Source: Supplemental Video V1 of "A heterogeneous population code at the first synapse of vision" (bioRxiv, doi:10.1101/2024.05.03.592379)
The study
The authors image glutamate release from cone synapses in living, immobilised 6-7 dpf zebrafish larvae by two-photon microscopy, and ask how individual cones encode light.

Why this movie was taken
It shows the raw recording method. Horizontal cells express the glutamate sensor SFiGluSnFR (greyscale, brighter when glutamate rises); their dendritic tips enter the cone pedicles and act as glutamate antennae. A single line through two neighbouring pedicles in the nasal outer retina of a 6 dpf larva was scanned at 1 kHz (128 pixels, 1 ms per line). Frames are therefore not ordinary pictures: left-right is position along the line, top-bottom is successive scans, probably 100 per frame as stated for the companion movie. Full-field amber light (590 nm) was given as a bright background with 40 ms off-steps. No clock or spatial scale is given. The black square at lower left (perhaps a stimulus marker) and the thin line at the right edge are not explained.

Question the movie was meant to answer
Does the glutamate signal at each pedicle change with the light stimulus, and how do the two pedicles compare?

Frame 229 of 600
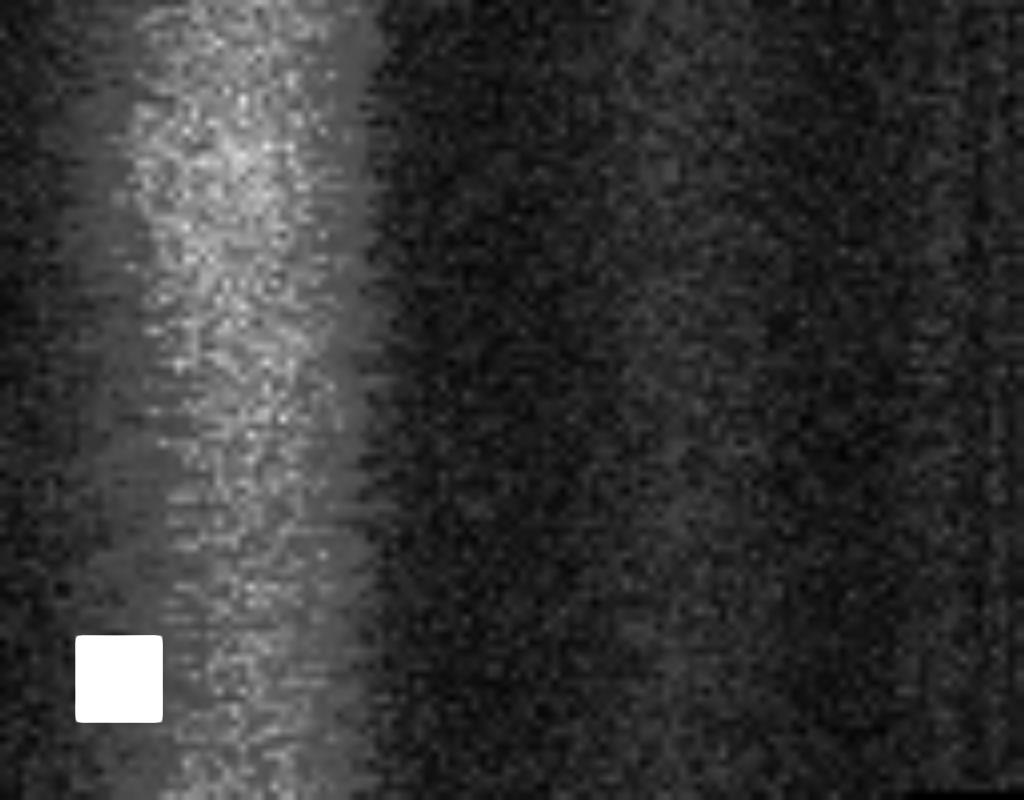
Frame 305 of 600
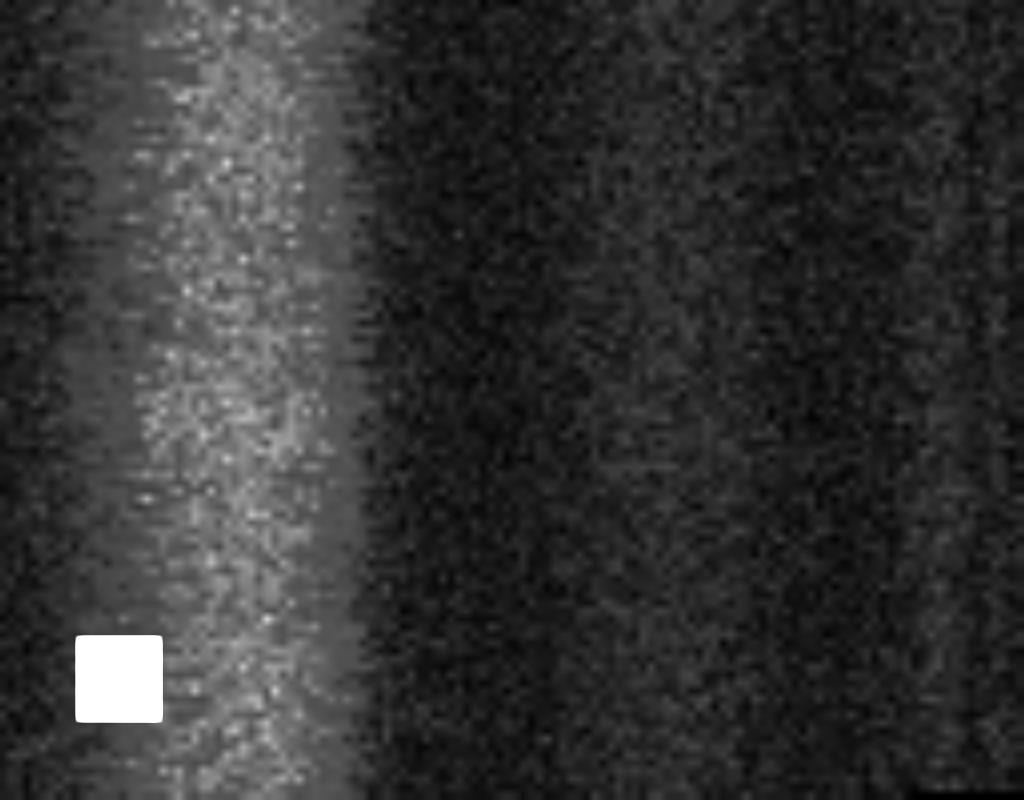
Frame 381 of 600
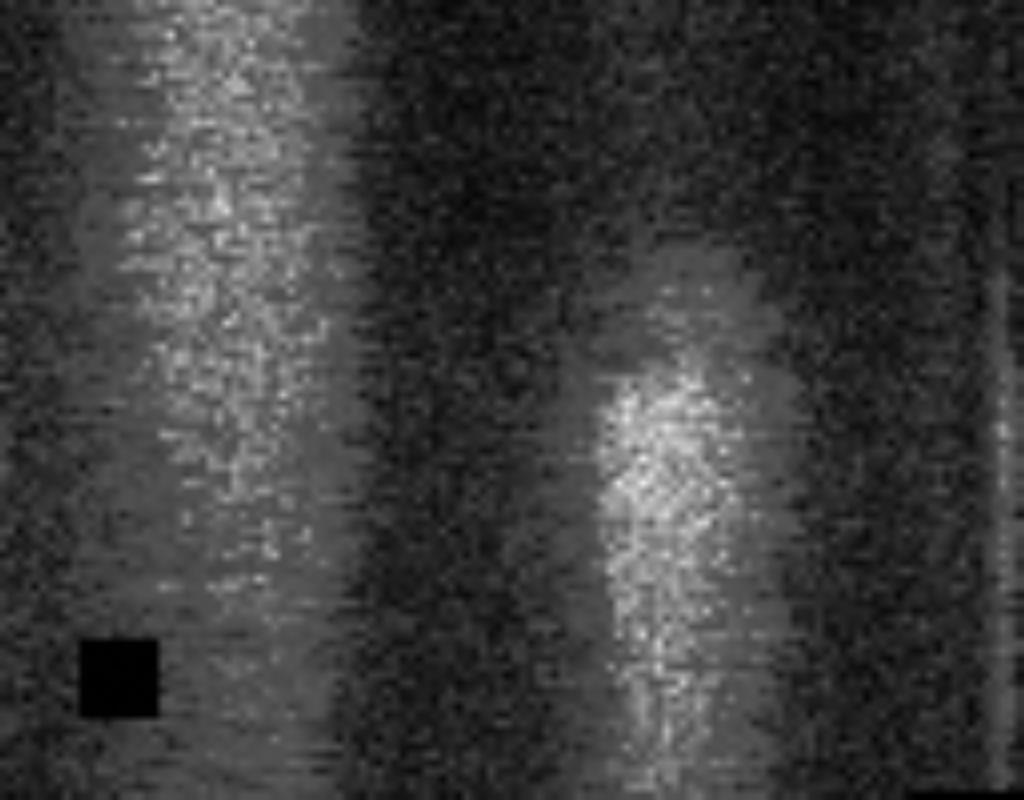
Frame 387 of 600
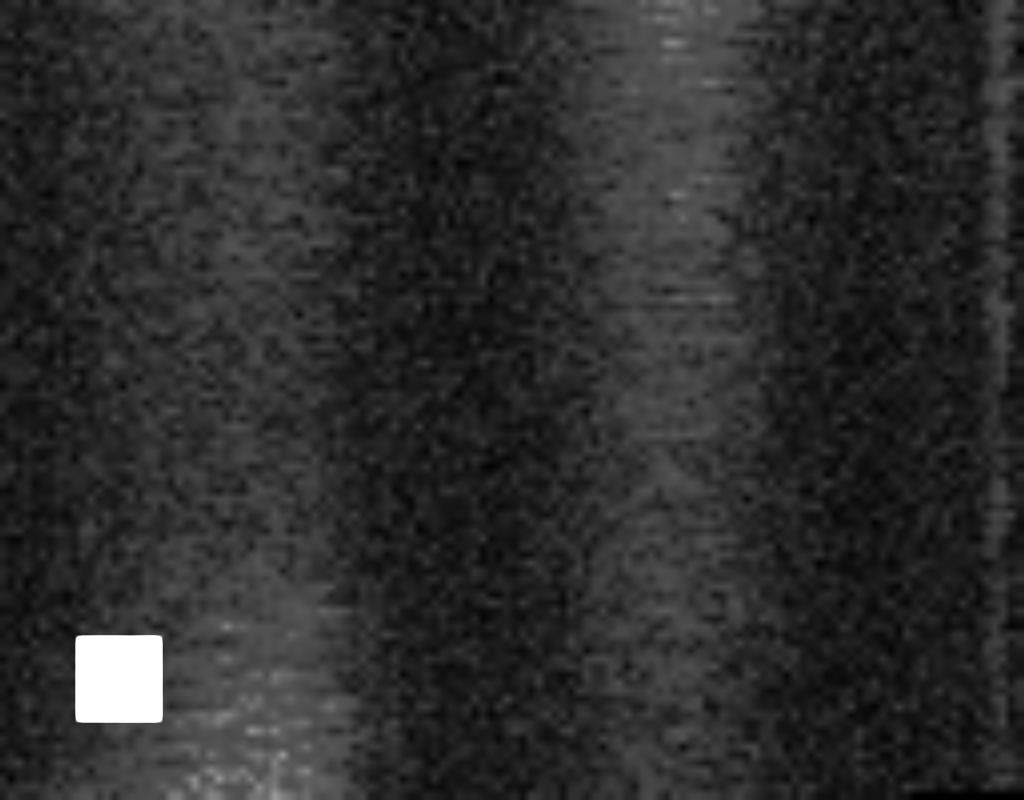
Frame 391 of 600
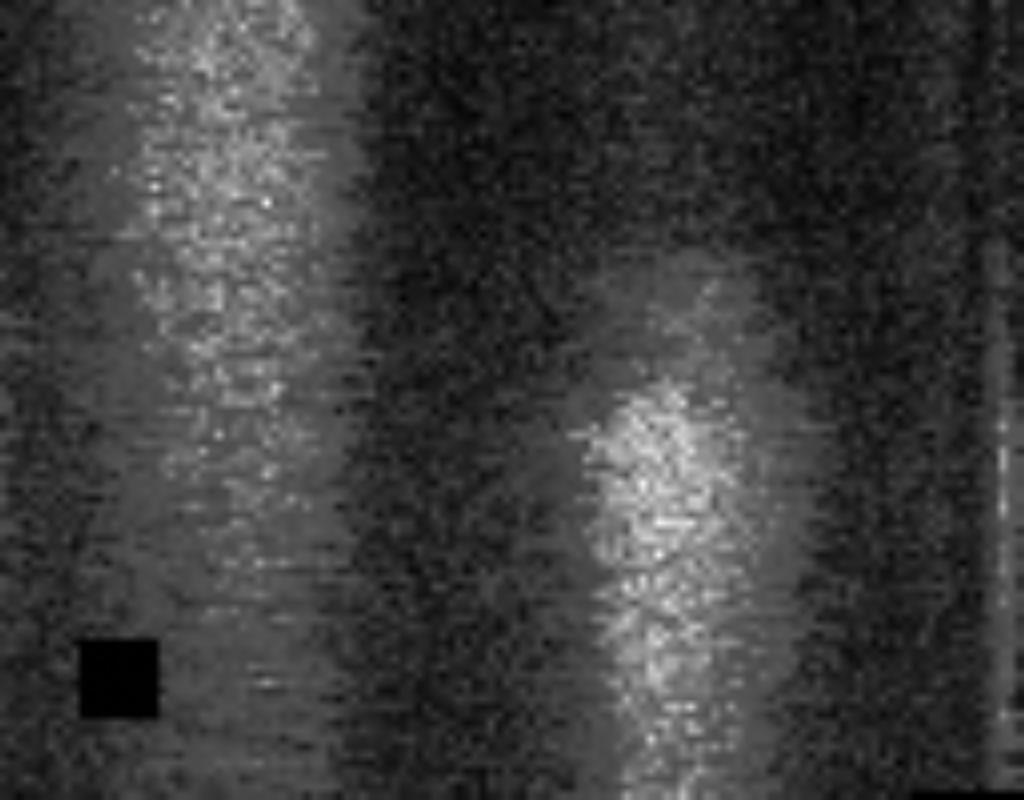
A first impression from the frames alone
The second surge may come from a different release site than the first rise. Frames show: in 206, 291, 376, 381, 391 and 496 the first weak rise is centred on the pedicle or slightly toward its far side. The brighter surge that follows 17-20 ms later (notes) appears off-centre, with its edge reaching toward the opponent cone. At the early step in 86 the core looks central and follows the first rise with little gap. Inference: the growing second component may be a separate ribbon or invagination recruited, or newly sampled, within the pedicle, instead of one vesicle pool releasing in two waves. The notes treated the two stages as one release process. Caveats: the offset is judged by eye and is only a few samples along the line. The compressed grey scale can exaggerate a two-stage look. An asymmetric sensor profile, an overlapping second terminal or slow drift could produce the same pattern.

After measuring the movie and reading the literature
Second glutamate wave arises off-centre at one cone
At one fish cone, glutamate after a brief darkening comes to rise in two waves about 19 ms apart, and in 45 of the last 49 steps the second wave was weighted to one side, so a second release spot is possible but neither its identity nor its apparent recruitment is tested.

What is missing comes first. No ribbon label, two-dimensional scan, focus record or raw linear data exists here, so the site and its recruitment cannot be tested, and the other movie gives 0 of 4 pedicles. This is one cone in one fish.

After each 40 ms darkening, the amber-sensitive cone's glutamate signal comes to rise in two waves about 19 ms apart. A clear second wave is present in 0 of the first 16 steps, 27 of the next 32 and all of the last 49. The first reader thought it came from a different place. A display-free test agrees in the late steps: once far-side brightness is matched before the surge and during the decay, the near side is brighter in 45 of 49 late steps, 24 of 32 middle and 5 of 16 early. Pooled, the late values are 0.74-0.84 against 0.46-0.56 for same-side pairs. Single steps are noisy: control pairs also pass in 25 and 32 of 97. At columns matched for base, peak and decay, the near side had covered 27 percentage points less of its rise before the surge. The neighbour's edge stays still, and the surge also occurs when light stays off.

Several measurements pull the other way. The far side and dim flanks also show two stages, so part of the delay belongs to the whole signal. The dim flanks show no late difference before the surge. The opponent cone is mildly inseparable too, at 0.55-0.70. The grey scale exaggerates the surge.

Two blurred spots of different timing fit best, but they may belong to one pedicle or to two overlapping cones; red cones in V2 differ by 13 ms. Partly shared dark fluctuations suit either. The separation is below the 0.7 um resolution. Growth is not shown to be recruitment: the dark profile shifted about four samples and the opponent cone drifted. Shifting the sampled columns did not uncover the effect early, but focus drift remains open.

The paper reduces this pedicle to one trace with a constant shape. Its Fig S2, however, shows two sensor spots within one red-cone outline with different traces, so spatial variety within a terminal is partly in print. The nearest study opened shows ribbons of one salamander cone acting independently in calcium. Left as possibly new are the lag and the growth, at one cone.

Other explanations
(1) Overlapping slower red-cone terminal above or below, exposed by drift: about 25%. For: V2 neighbours differ by 13 ms (27 vs 40 ms); axial PSF 2.2 um. Against: partly shared dark fluctuations, near and far jumps correlate 0.57.
(2) One terminal releasing in two temporal waves, offset set by uneven sensor, saturation or glutamate spread: about 30%. For: two stages everywhere including dim flanks; far-side peak stays about 93-110 while the near side doubles. Against: saturation should prolong the far-side signal, yet the far flank decays faster (0.44 vs 0.58 left at 100 ms).
(3) Grey-scale artefact alone: about 4%. It exaggerates, but the pooled matched test is display-free and null in early steps.
(4) Whole-line movement within each step: about 5%; neighbour edge stable late.
(5) Light leak or light return: under 2%.
The remaining uncertainty between spots (rival 1 counts as two spots of different cones) cannot be resolved here.

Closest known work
Nearest opened: PMC5504102. Ribbons within one salamander cone differ in calcium voltage dependence and in horizontal-cell feedback. Same: functional differences between sites of one cone. Left as new, if real: glutamate in vivo, a fixed lag of about 19 ms, and a late component that grows over repeats; seen at 1 cone.
Source paper Fig S2 (opened): two spots in one red-cone outline with different traces, undiscussed in the passages read.
PMC8318593 (opened by keyword): zebrafish UV-cone release differs between regions, modelled with vesicle pools; no mapping within a pedicle in the passages read.
Abstracts only: PMC9206079, asynchronous release dispersed across the active zone of pyramidal-cell outputs; PMC3910126, cone release entirely at ribbons, rod slow release mostly not; PMC12668674, calcium microdomains differ across zebrafish bipolar ribbons.

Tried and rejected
Noise-matched linearisation of grey: curve not monotone, residuals large, so NMF and centroid shifts (1.6-2.0 samples late; -4 to -5, opposite sign, early) are not relied on. Mid-column near-far lag of 13 ms: partly display-driven. Edge strip as an independent cone: dark fluctuations correlate 0.51-0.57 with R, possible scan-edge copy, not counted. Opponent-centroid position versus jump size, detrended: r=0.11, so no step-to-step link with sideways drift. First-wave size versus jump: r=-0.18 near, -0.27 far, and -0.46 far with far; the latter shares a baseline window, so not interpreted. First long-step reading used a wrong frame, corrected in a check.

